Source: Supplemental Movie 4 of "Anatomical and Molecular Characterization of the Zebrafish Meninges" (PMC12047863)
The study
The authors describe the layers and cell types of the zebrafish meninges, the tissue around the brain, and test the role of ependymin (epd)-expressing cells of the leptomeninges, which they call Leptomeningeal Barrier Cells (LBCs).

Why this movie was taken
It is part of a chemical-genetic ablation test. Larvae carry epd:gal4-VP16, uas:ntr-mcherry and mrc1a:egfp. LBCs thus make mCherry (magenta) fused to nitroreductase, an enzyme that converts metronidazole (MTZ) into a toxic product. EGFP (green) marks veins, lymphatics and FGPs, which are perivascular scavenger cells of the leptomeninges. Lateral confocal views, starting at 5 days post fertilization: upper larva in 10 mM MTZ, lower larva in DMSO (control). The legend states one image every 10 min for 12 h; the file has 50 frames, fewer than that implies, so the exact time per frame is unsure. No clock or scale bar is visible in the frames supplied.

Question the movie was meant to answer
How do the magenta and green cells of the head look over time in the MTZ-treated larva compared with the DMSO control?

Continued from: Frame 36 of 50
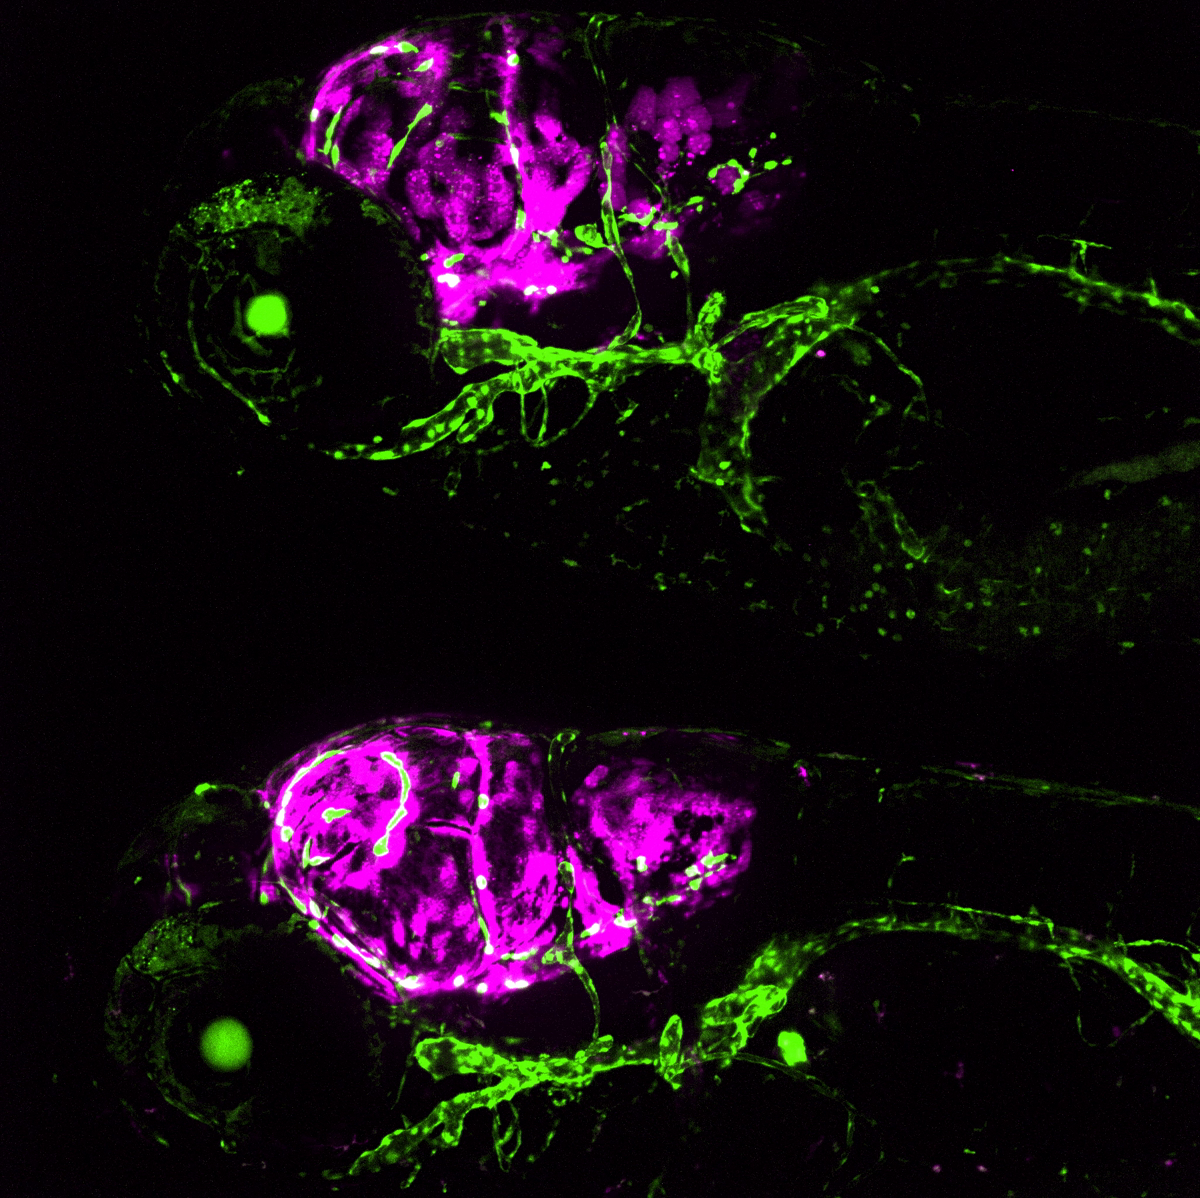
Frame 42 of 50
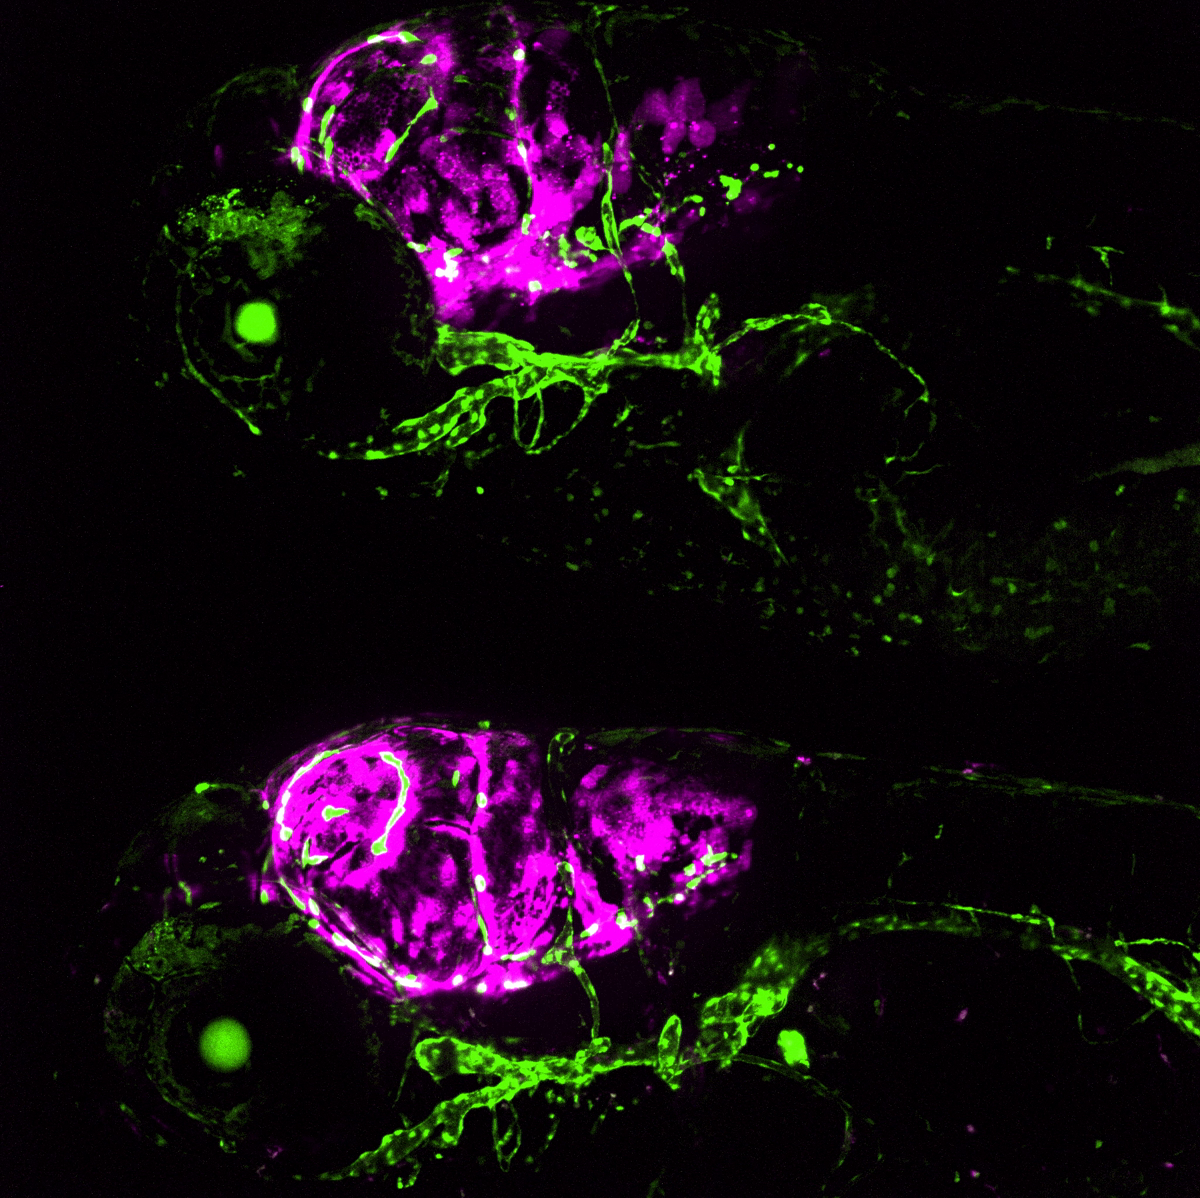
LBCs in the MTZ larva keep disintegrating. The hindbrain cluster of rounded bodies shrinks to a few dim lobes among fine specks, and the midbrain disc, still one cleft mass at first, becomes ragged clumps with dark holes, as expected if dying cells fragment and their remains are cleared. LBCs along the lower midbrain edge stay bright, and from frame 40 the band reaches back toward the hindbrain, probably because the head tilts. Control LBCs keep strong mCherry and their pattern.

The EGFP-positive horseshoe holds its mCherry body through frame 40, then abruptly becomes a compact clump with no mCherry visible inside. A probable FGP may have digested or lost its cargo, or collapsed, but the head is shifting, so overlap in depth remains possible.

The common cardinal vein of the MTZ larva loses its dim upper part at frame 40, whereas the trunk cardinal vein has been fading gradually and now survives only in pieces. The control's trunk vein has faded at least as much, so this loss fits a change in imaged depth or EGFP bleaching better than endothelial death from MTZ.

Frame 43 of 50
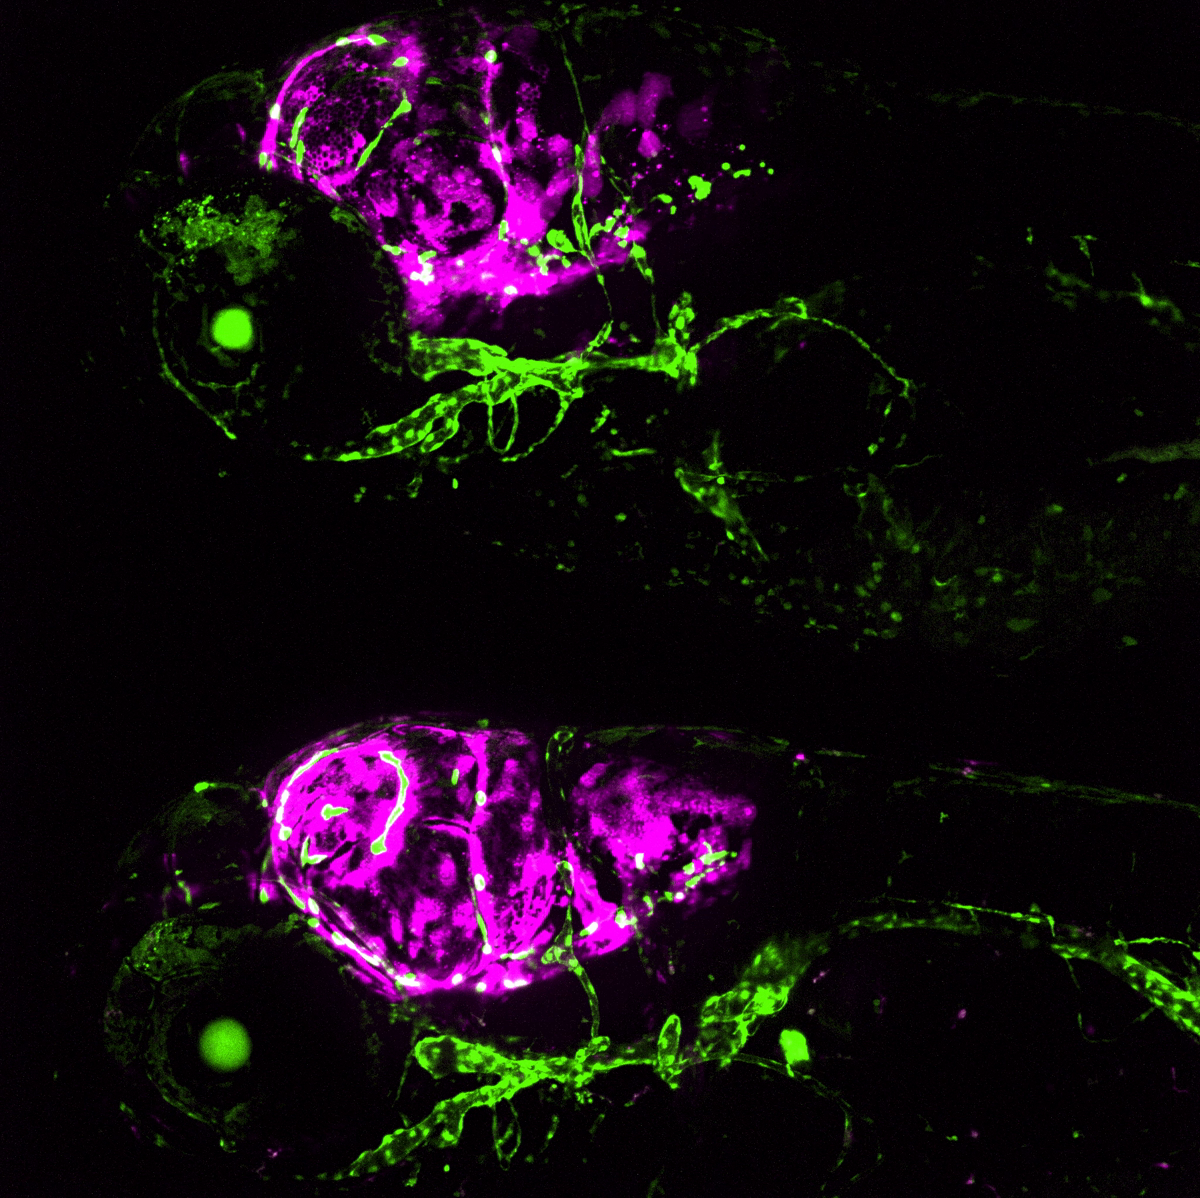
The MTZ larva moves in one step here, so most of the change is probably a new view of its LBCs rather than an hour's worth of damage compressed into one frame. The whole head slides forward, and the brain shifts more than the lens, which suggests slight tilt. The ragged midbrain LBC clumps now look like a fuller, grainy disc around one main dark hole. LBCs are unlikely to regrow this fast, so the earlier raggedness was partly depth-dependent. Over the tectum, mCherry resolves more clearly into a honeycomb, perhaps signal around unlabelled cells or vacuoles inside damaged LBCs.

The rounded hindbrain bodies are now fewer, dim and more separated, which fits continued fragmentation, though tilt may exaggerate it. The beaded probable FGPs and the compact clump persist, with no mCherry clearly inside. The head veins remain continuous, and the remnants of the trunk cardinal vein barely change. Control LBCs and vessels do not visibly change.

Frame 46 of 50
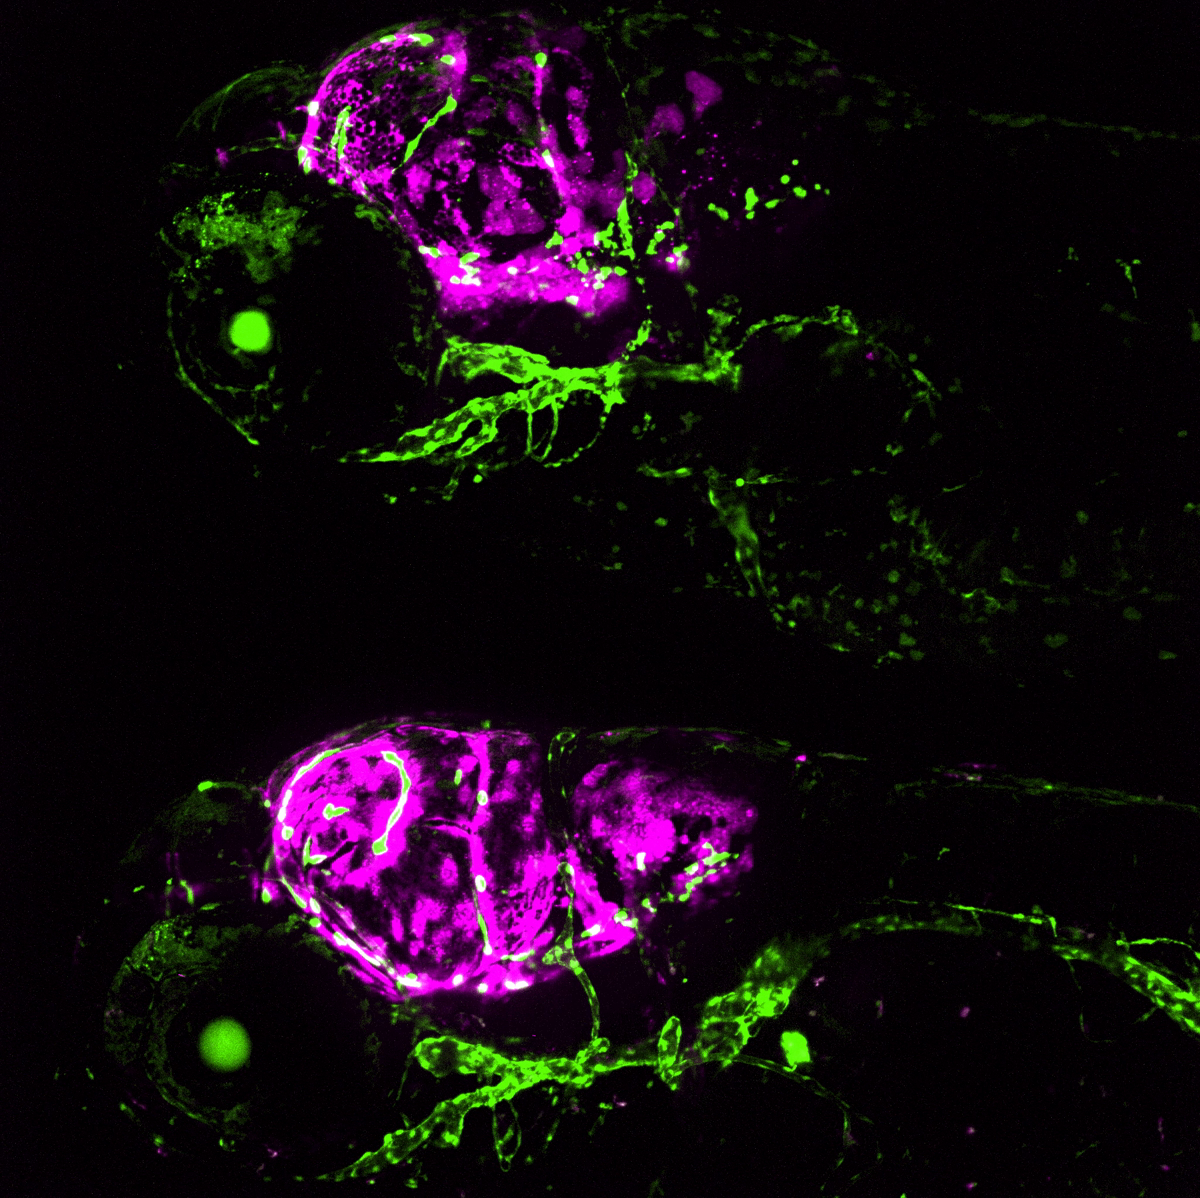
Damage in the MTZ larva is probably now reaching thin vessels, in addition to the LBCs and FGPs, though the brain keeps shifting, so the movement noted earlier was not a single step. The brain slides tailward, again more than the lens. The midbrain LBC disc separates into lobed clumps with wide gaps, and the hindbrain keeps only isolated dim bodies and fine mCherry specks, as expected of fragmenting cells. The rear arm of the lower midbrain LBC band also shortens, and its core, though still bright, starts to lose its most intense signal.

The slender vein climbing beside the hindbrain goes from a nearly continuous line to a beaded, broken one, the compact EGFP-positive clump splits into smaller pieces, and more EGFP-positive balls collect behind the midbrain. Vessel injury is not an expected result of losing LBCs alone: in another line, brain vessels looked normal a day after epd-expressing cells were ablated (PMC11220022). Failing circulation or general toxicity is therefore a stronger candidate for the vessel than for the FGPs, but tilt could also carry thin vessels out of the imaged depth. The large head veins dim toward the rear yet remain recognizable. The control's LBCs, FGPs and vessels hardly change, so this deterioration is confined to the treated larva.

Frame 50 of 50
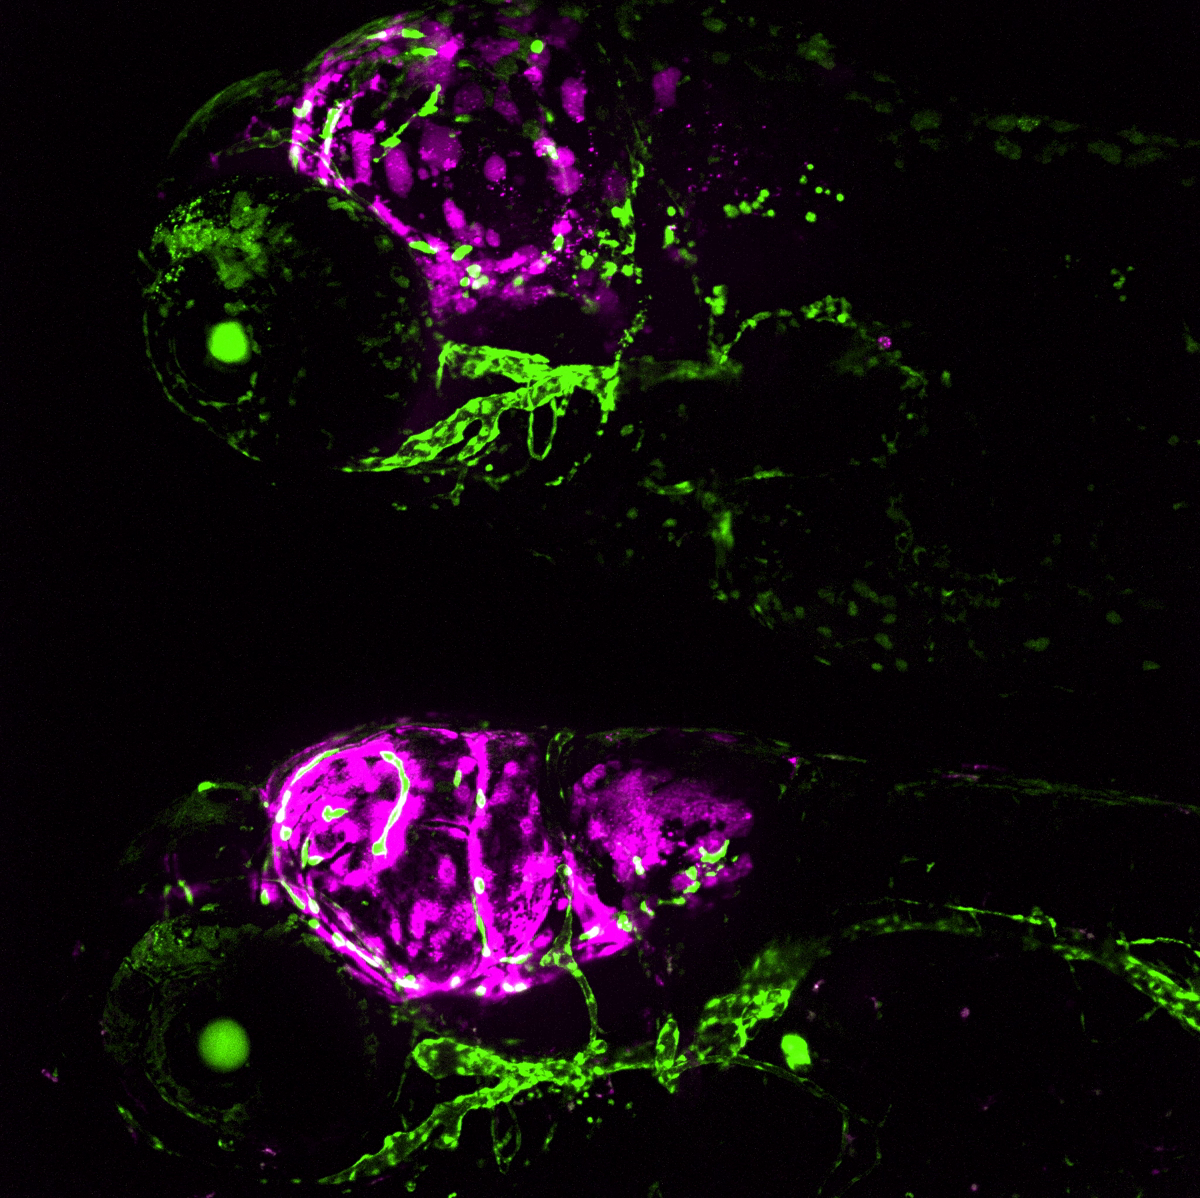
LBC death in the MTZ larva now reaches the cells that had held out longest, and this is the fastest loss of the movie. The lower midbrain LBC band dims, thins and crumbles into grains, losing about two thirds of its bright area within two frames, while the midbrain clumps separate into isolated oval bodies and the tectal honeycomb breaks into patches. Bright mCherry in the whole larva halves after frame 46; the control's falls by only about 7%. This fits delayed killing where nitroreductase or drug access was lower. Because the loss runs step by step through several regions, it is hard to explain by tilt alone, although the head still shifts.

EGFP-positive cells also deteriorate further: probable FGPs near the hindbrain become separate round balls, and the tectal club-shaped cell is drawn into lumps joined by a thin thread. Loss of LBC support probably explains the FGP rounding; failing circulation or general toxicity could add to it, since 10 mM MTZ for two days is directly toxic to larvae in other work (PMC10417516). Without an MTZ-treated larva lacking nitroreductase, the movie cannot separate them. The large face and head veins persist, although their rear continuation dims.

Control LBCs, FGPs and vessels stay essentially unchanged, so the movie supports progressive LBC ablation, with FGPs rounding alongside it and thin vessels failing only at the end.

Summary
LBCs form a thin meningeal cover over the midbrain and hindbrain, next to FGPs and veins. In the treated larva, LBC nitroreductase should convert MTZ into a DNA-damaging product inside these cells. If the file spans 12 h, each frame is about 15 min; at 10 min per frame it spans about 8 h.

LBCs start bright in both larvae, though the treated one has only about 60% of the control's mCherry area (frame 1). With MTZ they clump by frame 8 (roughly 1–2 h) and smooth into blurred lobes by frame 15 (2–3.5 h) with almost no loss of total mCherry. By frame 36 (6–9 h) hindbrain LBCs are dim rounded bodies, while the lower midbrain band stays bright. That band crumbles after frame 46, when bright mCherry in the larva halves within four frames; isolated oval bodies remain, fitting cell death, although no death marker is present. Probable FGPs become notched and shorten by frames 11–16, bead from about frame 22 and end as separate balls. Slender hindbrain vessels break up only after frame 44. Control LBCs coarsen but stay bright.

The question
With MTZ, LBC mCherry changes from a broad sheet to clumps, dim rounded bodies and scattered remnants; hindbrain mean signal falls by about three quarters, against one third in the control. Probable FGPs change early, while most LBC mCherry is still present; thin vessels fragment late, and large face veins persist. Control LBCs keep strong mCherry and broad cover, and the control tectal loop and head veins persist. Its hindbrain FGP row beads slightly. EGFP-positive area falls by nearly half in both larvae, and the trunk cardinal vein fades gradually in both, so overall EGFP loss and trunk fading are not specific to MTZ.

The movie answers clearly for LBCs (compare frames 1, 15, 36 and 50) but only partly for EGFP-positive cells. Movement, one larva per condition and no nitroreductase-negative MTZ control leave the cause of their damage open. Other work supports loss of LBC support for the FGP rounding, but found normal brain vessels after ablating epd-expressing cells (PMC11220022).

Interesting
1. Hindbrain LBCs fail before the lower midbrain band, which collapses abruptly (frames 46–48). LBCs may differ in nitroreductase level, drug access or resistance. The order is fairly certain in this larva, the cause unknown. Test: relate starting mCherry to survival time cell by cell in many larvae, with markers for apoptosis and parthanatos.

2. Probable FGPs shorten while many LBCs remain, and one arches over an mCherry body (frame 29), encloses it as a horseshoe (frames 36–40) and then becomes a compact clump (frame 41). FGPs may lose LBC support and also engulf LBC debris, as the authors report in adults. Rounding is clear; uptake is uncertain. Test: high-resolution 3D imaging with a lysosome marker, plus MTZ-treated larvae lacking nitroreductase.

3. Oval EGFP-channel bodies gather over the yolk and, from about frame 46, along the upper trunk of the treated larva. The control's trunk lacks them, but its yolk is barely in view. They could be stressed skin cells, macrophages or autofluorescence, hinting at body-wide decline; longer exposure to 10 mM MTZ activates an inflammation reporter in larval skin (PMC10417516). Their presence is clear, their identity a guess. Test: image EGFP-negative siblings, add skin and macrophage reporters, and record heartbeat and blood flow.

